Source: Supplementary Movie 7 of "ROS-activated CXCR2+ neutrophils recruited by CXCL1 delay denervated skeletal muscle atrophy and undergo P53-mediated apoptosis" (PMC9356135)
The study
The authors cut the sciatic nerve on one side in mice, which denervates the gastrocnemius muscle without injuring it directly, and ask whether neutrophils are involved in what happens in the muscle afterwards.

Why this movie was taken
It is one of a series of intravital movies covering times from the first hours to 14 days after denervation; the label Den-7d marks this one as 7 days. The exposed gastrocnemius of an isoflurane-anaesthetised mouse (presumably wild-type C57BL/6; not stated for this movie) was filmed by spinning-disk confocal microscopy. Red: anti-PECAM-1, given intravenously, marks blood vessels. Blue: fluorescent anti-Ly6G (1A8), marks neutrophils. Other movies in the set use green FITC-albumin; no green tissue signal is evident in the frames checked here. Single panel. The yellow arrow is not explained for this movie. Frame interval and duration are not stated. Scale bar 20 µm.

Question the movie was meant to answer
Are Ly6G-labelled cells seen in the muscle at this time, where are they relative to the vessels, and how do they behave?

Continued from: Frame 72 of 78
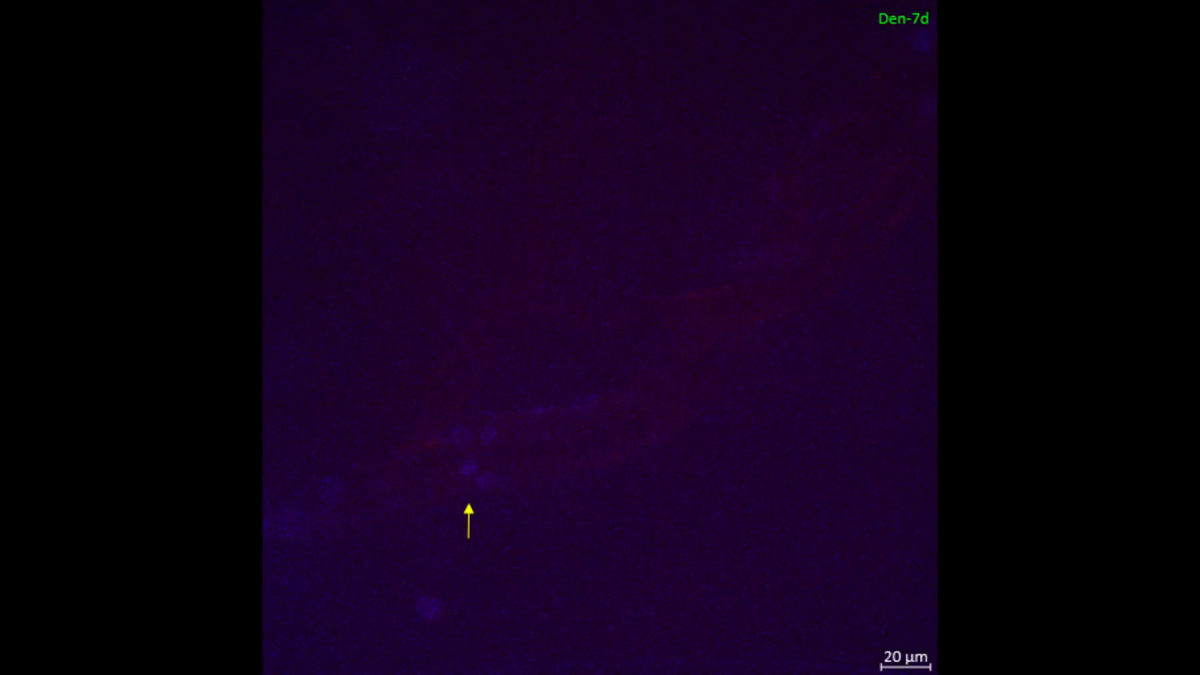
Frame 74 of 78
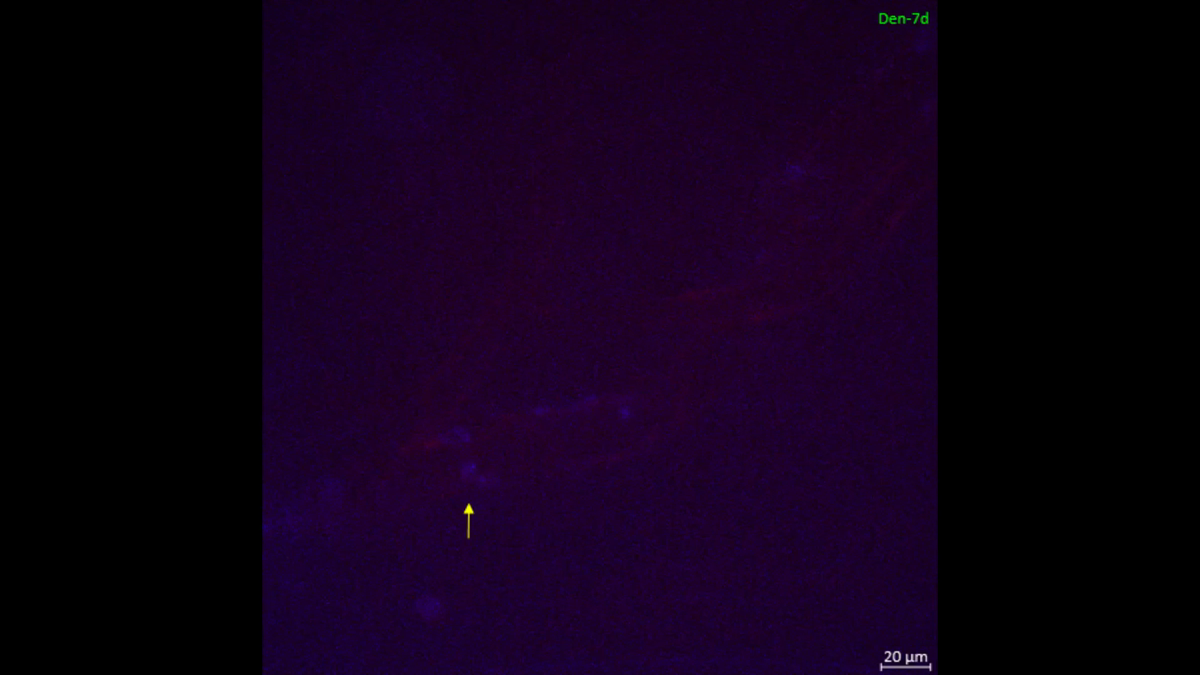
A neutrophil released from the arrowed site now moves quickly downstream, which strengthens the case that the newcomer's pause was not firm arrest. The second body beside the upper cell is gone, and a bright, compact Ly6G-positive cell appears about 30 µm farther on, between the two PECAM-1 lines. It then moves roughly 26 µm to lie just below the downstream end of the upper-wall strip. If it is one cell, these steps are two to three times longer than most rolling steps seen here, so fewer bonds probably slow it. It may have come off the wall into the stream, or be rolling fast on the near or far wall, which would look mid-lumen in this view.

It passes the strip cells without displacing them. The arrow's upper cell and two-lobed foot also hold, though the upper cell gains a faint upstream extension in one frame. Past the bend, a faint spot appears to advance about 13 µm and brighten. No neutrophil is seen crossing the wall.

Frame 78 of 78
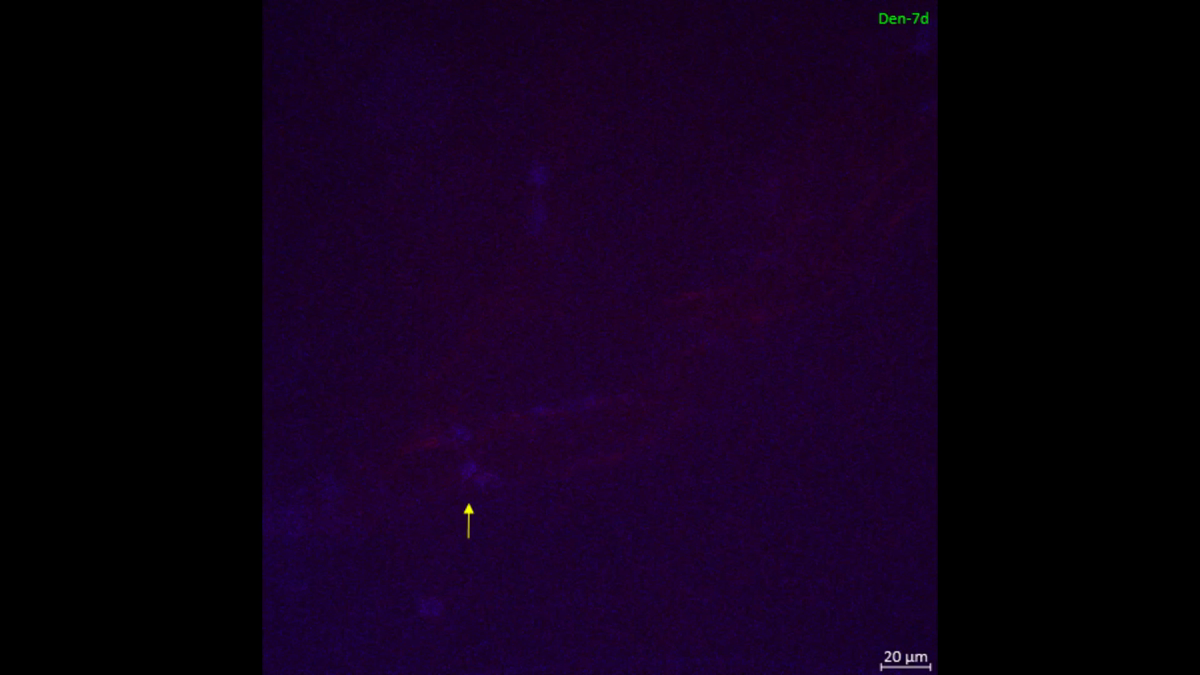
The released neutrophil is slowed again by the venule wall, so its fast run was only a brief loss of grip. The Ly6G-positive cell advances about 7, 10 and then 11 µm per frame, following the upper PECAM-1 line around the start of the bend before it is lost at the end. These roller-sized steps suggest that selectin bonds re-formed, though not enough held for arrest.

The side branch probably delivers more cells. One neutrophil appears above the point where its walls become visible and, a frame later, two bodies sit about 17 µm apart in line toward the junction; which was first is unclear. Past the bend, a faint spot advances about 17–20 µm toward the field edge and is then lost.

The arrow's upper cell, two-lobed foot and upper-wall strip outlast all this traffic, as do the two field-edge cells, which arrived by travelling and stayed. So at day 7 this vessel holds arrested neutrophils while others roll past, with no crossing seen and no convincing neutrophil in the tissue. Without an innervated control here, this behaviour cannot be attributed to denervation; surgical exposure alone can bring P-selectin to the surface of muscle venules and support rolling (PMC5437312).

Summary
Seven days after denervation, this gastrocnemius vessel, probably a venule about 20 µm wide, holds a few neutrophils at its wall while others travel past. In other inflamed venules, selectin bonds support rolling and integrins support arrest; neither is labelled here. Times are frame numbers because the interval is unknown, and frames 32 and 63 repeat the frame before.

From frame 1, a Ly6G-positive cluster spans the lumen by the arrow, and drawn-out cells line the upper PECAM-1 wall. Between frames 5 and 33, other neutrophils move away from the cluster in uneven steps, probably downstream. One seems to join the cluster, pass around it and leave (frames 5–13), and others come down a side branch that opens beside it. Near the field edge, two travellers stop, one where it catches up with a stalled cell (frames 26–33) and one on the opposite wall (frames 35–36); cells remain at both sites to frame 78. By frame 40 the cluster's middle is gone, leaving an upper cell and a foot that later resolves into two bodies, so it probably held several neutrophils. More cells roll along the upper wall (frames 51–57). One pauses against the upper cell by frame 70, separates by frame 72 and runs quickly downstream by frame 74, then slows before being lost by frame 78. Signal persists at the upper wall and foot throughout.

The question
Partly answered. Ly6G-labelled cells are clearly present at day 7, within or along the PECAM-1-outlined vessels (frames 1, 20, 45, 62, 78). Their behaviour divides into prolonged retention (the arrow site and upper-wall strip in all frames, the field edge from about frame 35) and stop-and-go travel consistent with rolling (frames 8–33, 51–57, 66–78). No neutrophil is seen crossing the wall. The strip signal lies within about 1 µm of the PECAM-1 line, so whether those cells are inside or just outside the endothelium is unresolved. The round, immobile spot away from the vessel is not evidence of an extravascular neutrophil: it occupies the same place in the field in the day-14 movie, so it is an imaging artefact. Identities between frames are inferred, and speeds cannot be calculated. Without an innervated control, the movie cannot show that denervation causes this behaviour, and surgical exposure itself can induce rolling (PMC5437312).

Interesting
First, retention recurs at one spot, where a side branch about 12 µm wide joins. Disturbed flow or locally high ICAM-1 could make it sticky. I am fairly sure of the retention and the junction, since averaging all frames shows two PECAM-1 walls opening beside the cluster, but not of the cause. Flow mapping and ICAM-1/P-selectin staining would test this, with integrin blockade to test the anchor.

Second, neutrophils touch attached ones, and their fates differ: those at the arrow pause for a few frames and leave, while one near the field edge stops behind another. Neighbours might slow passing cells through PSGL-1–L-selectin contacts, which let neutrophils tether to rolling neutrophils in flow chambers (PMC5437312), or simply obstruct them. I have low confidence. Fast volumetric tracking could compare pauses at occupied and empty wall, with and without PSGL-1 or L-selectin blockade. Anti-Ly6G itself can alter integrin-dependent neutrophil migration (PMC8302578), so a neutrophil reporter mouse is a useful check.

Third, two cells near the field edge pass from travel to lasting retention, one by each wall, and the one on the upper wall stays within about 1 µm for more than 40 frames. This is the clearest arrest in the movie, but both are partly at the edge of view. Local chemokine or slow flow could explain it. Imaging farther downstream, with a timed interval and chemokine-receptor or integrin blockade, would separate these.

